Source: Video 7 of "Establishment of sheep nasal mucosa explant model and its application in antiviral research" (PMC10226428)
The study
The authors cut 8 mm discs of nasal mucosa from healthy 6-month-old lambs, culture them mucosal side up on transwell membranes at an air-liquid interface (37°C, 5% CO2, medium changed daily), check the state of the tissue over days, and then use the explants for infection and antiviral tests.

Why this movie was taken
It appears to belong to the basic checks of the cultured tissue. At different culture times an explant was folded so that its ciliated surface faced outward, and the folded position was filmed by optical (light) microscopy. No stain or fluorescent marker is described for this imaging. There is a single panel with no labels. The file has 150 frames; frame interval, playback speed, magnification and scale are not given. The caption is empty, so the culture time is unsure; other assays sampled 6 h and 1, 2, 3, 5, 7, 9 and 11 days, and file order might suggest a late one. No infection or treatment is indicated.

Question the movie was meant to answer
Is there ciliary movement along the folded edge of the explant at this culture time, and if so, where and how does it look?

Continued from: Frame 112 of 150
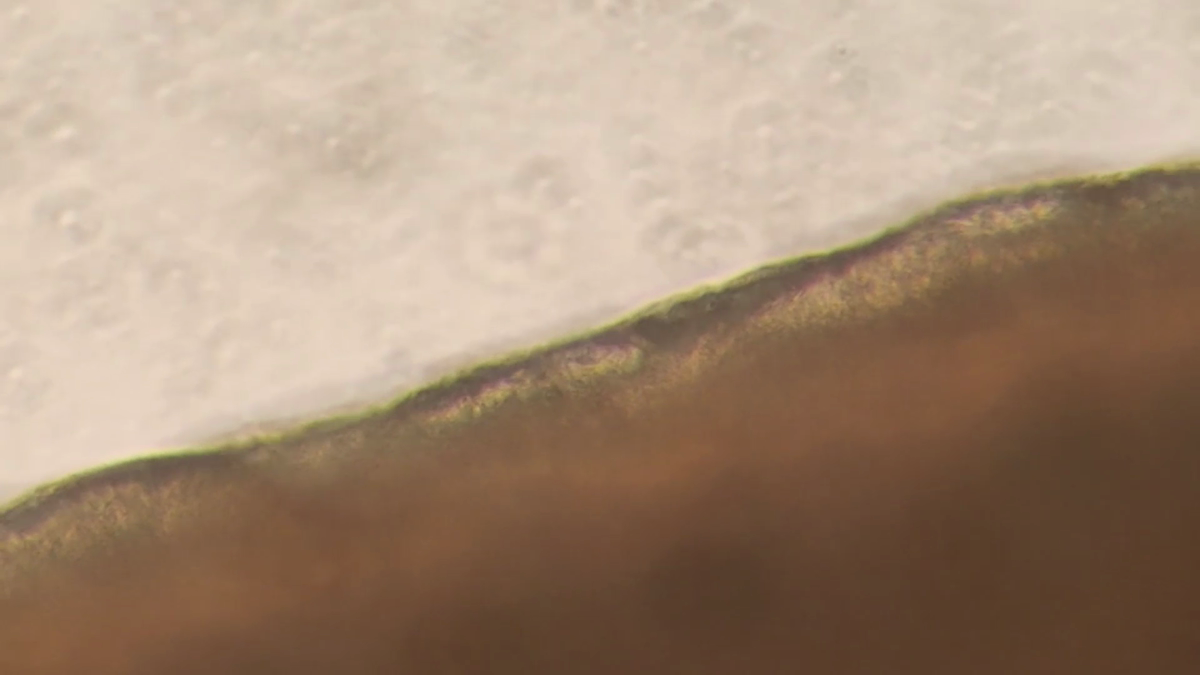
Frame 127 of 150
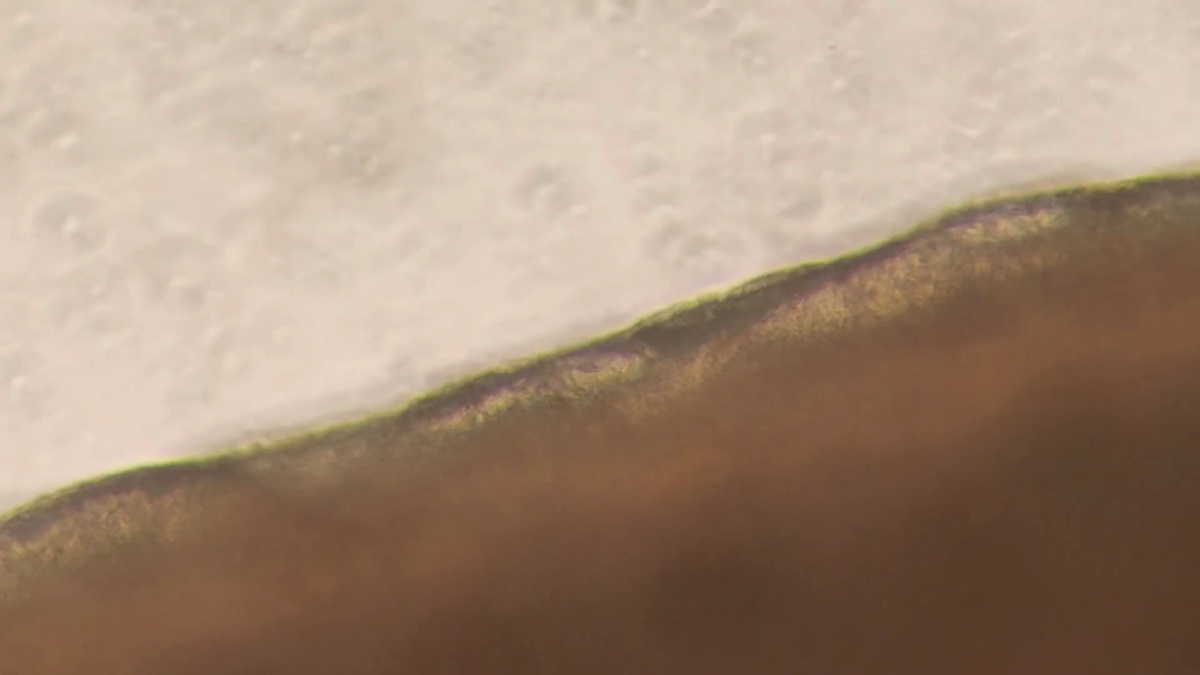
The fluid near the epithelium carries the ring-like body onward toward the upper end of the rim at an even pace, while two new bodies follow from the lower side. The first body converges on the tissue and tightens into a darker spot as it comes nearer to focus. The two followers are farther out and move at little more than half its speed. They are at different depths, because they cross in projection without affecting each other: one heads toward the rim and the other slightly away from it.

Steady motion is what many unsynchronised ciliary strokes would produce, because their combined push averages into continuous flow. The faster transport nearer the surface again points to the cilia as its source, since a current passing a still wall would be slowed there. Convection could still add to it.

Flicker persists in the same patches along the edge, with a quieter stretch toward the lower end, so the active areas are stable. Strokes remain unresolved. The epithelium keeps its contour without visible shedding, and its slight displacement is shared by the background marks, so it is not contraction.

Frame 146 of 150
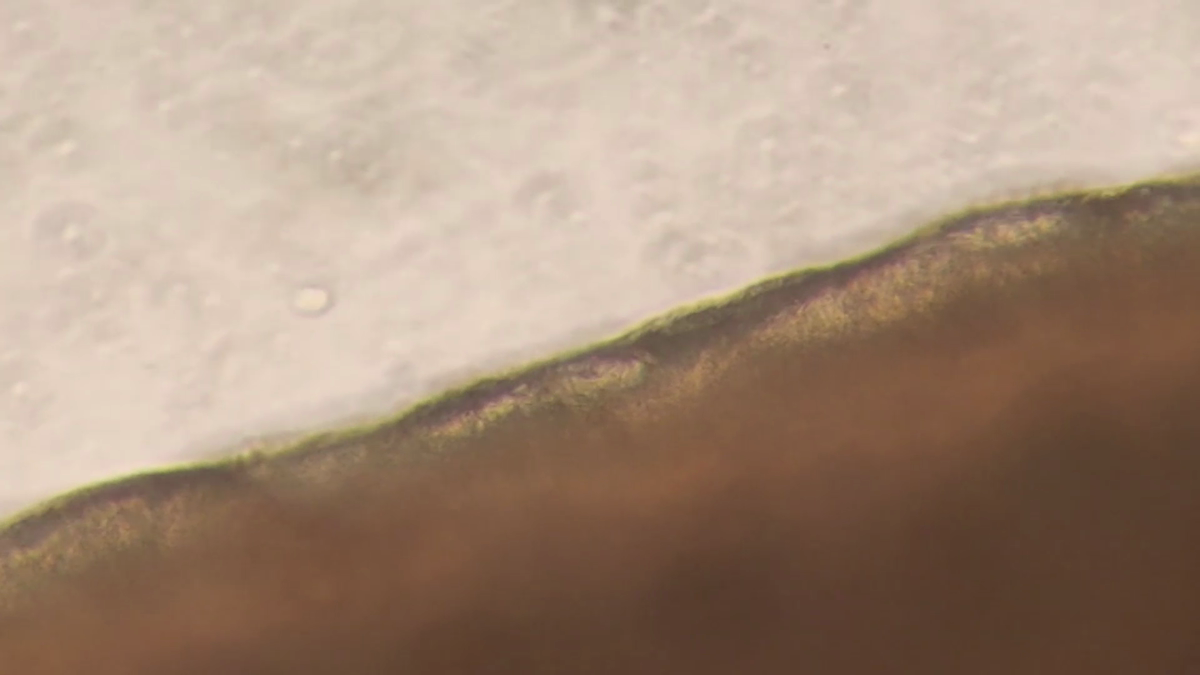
The fluid along the epithelium keeps flowing toward the upper end of the rim, now carrying at least four bodies at once. The one followed longest runs past the upper rim and leaves, having crossed the whole field. A new one, probably a shed cell or mucus droplet, enters opposite the lower rim and advances at a similar fast pace while slowly converging on the tissue. It sharpens from a blurred ring into a compact refractile body as it moves into the focal plane. Two blurred rings farther out are about 30-40% slower, so the newcomer catches up with them.

This shared direction with a speed gradient fits continuous ciliary pumping. In other nasal epithelia, too, bead speed falls with distance from the cilia [PMC5510807]. Depth is uncertain, and convection may contribute.

A small granular tuft on the lower rim keeps changing texture without moving along the edge, as anchored cilia or trembling mucus might; it is no more active than before. Strokes remain unresolved, and the epithelium shows no visible shedding.

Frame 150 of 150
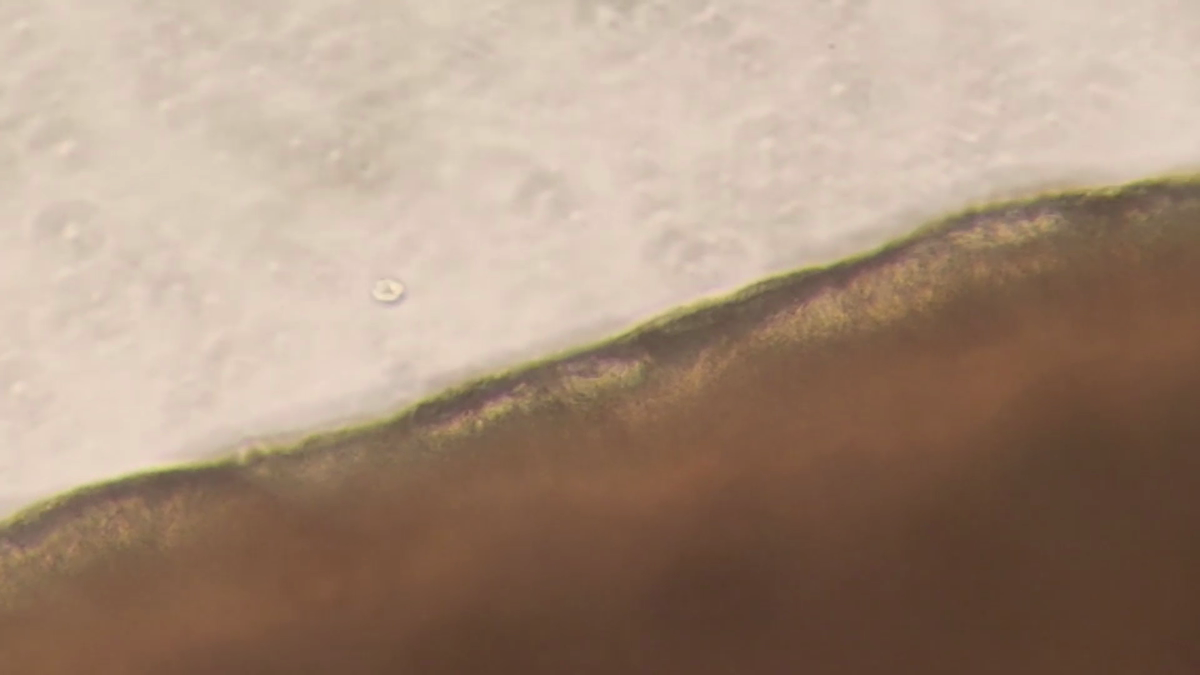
The fluid beside the epithelium is still flowing toward the upper end of the rim as the movie ends. The compact body followed in the last note advances in nearly equal steps while the mucosa and fixed marks hold still. A dark centre appears in it and changes shape, so it is shifting in depth or perhaps tumbling in sheared flow. It is probably a shed cell, though a mucus droplet or bubble is possible. The blurred rings farther out still move the same way but more slowly, which keeps the gradient expected from a pump at the surface.

The granular tuft on the lower rim changes texture in place, but strokes remain unresolved. Overall, fast flicker confined to fixed patches of the edge, together with one-way flow that stays fast right beside the tissue, makes ciliary beating on an intact-looking epithelium very likely. No metachronal wave is shown, and some contribution from convection has not been ruled out.

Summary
In nasal mucosa, multiciliated cells use ATP-powered dyneins to bend their cilia, and aligned strokes move mucus and fluid along the surface. Here, the fluid beside the folded epithelium streamed toward the upper end of the rim through the whole movie, most likely by ciliary pumping. A blurred body ran from the lower rim to mid-rim in frames 1–28, then slid along the apical edge until about frame 34. A second passed opposite the upper rim and left near frame 64, and a small one ran close beside the upper rim until about frame 88. A ring-like body crossed the entire field between about frames 79 and 146, followed by slower rings and by a body that sharpened near the end. Bodies nearer the rim usually moved fastest. The outermost clear ring (about frames 27–72) was about 40–45% slower than the bodies near the rim and drifted away from the tissue.

Patches of the apical edge flickered in place throughout: a tuft on the lower part, stretches midway and the upper end. Their strength stayed about the same from start to finish. The epithelium kept a continuous contour, without visible shedding or contraction, so it appears structurally preserved at this resolution. A slow displacement of tissue and background marks together was not a tissue response.

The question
Ciliary movement along the folded edge is very likely, although individual strokes are not resolved. Two observations agree. First, fast flicker is confined to fixed patches of the edge and of the bright layer just inside it, while an equally sharp stretch toward the lower end and the background marks are much quieter; this argues against image jitter or compression as the main cause. In several patches the signal tends to alternate every two to three frames, close to the sampling limit, so its true rate could be aliased. Second, flow is one-way and stays fast beside the tissue, where a current passing a still wall would be slowest. Neighbouring patches are not in step, and no consistent travelling wave is shown. The haze outside the rim could be cilia, mucus or defocus. A contribution from convection cannot be excluded, and without frame interval, scale or culture time, beat frequency, flow speed and age-dependence cannot be judged.

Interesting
First, every moving body travelled toward the upper end. Neighbouring cells may retain aligned ciliary polarity in culture. Confidence is moderate to high for directed flow, low for polarity, because three other movies of the paper also show flow in the same sense across the view, which might reflect mounting or a bath current. Tracking beads before and after rotating the explant, with ciliary dynein inhibited or with killed tissue, would separate these; basal-foot imaging would test alignment.

Second, speed fell with apparent distance from the rim, and some bodies converged on the tissue while others drifted away. In nasal cells beating in open fluid, beads also move fastest nearest the ciliated edge [PMC5510807]. The diverging paths could belong to a wider circulation that brings particles or virus to the surface and away again. Confidence is moderate for the gradient and low for circulation, because depths are unknown and no return flow was seen. Three-dimensional bead tracking would map it.

Third, flicker stayed in separate patches with a quiet stretch toward the lower end. Ciliated cells may be clustered, or mucus may restrain beating between patches. Confidence is moderate that activity is patchy, low for the reason, because focus and viewing angle also vary along a fold. High-speed imaging, gentle mucus removal and later staining for acetylated tubulin and MUC5AC at the same sites would distinguish these.

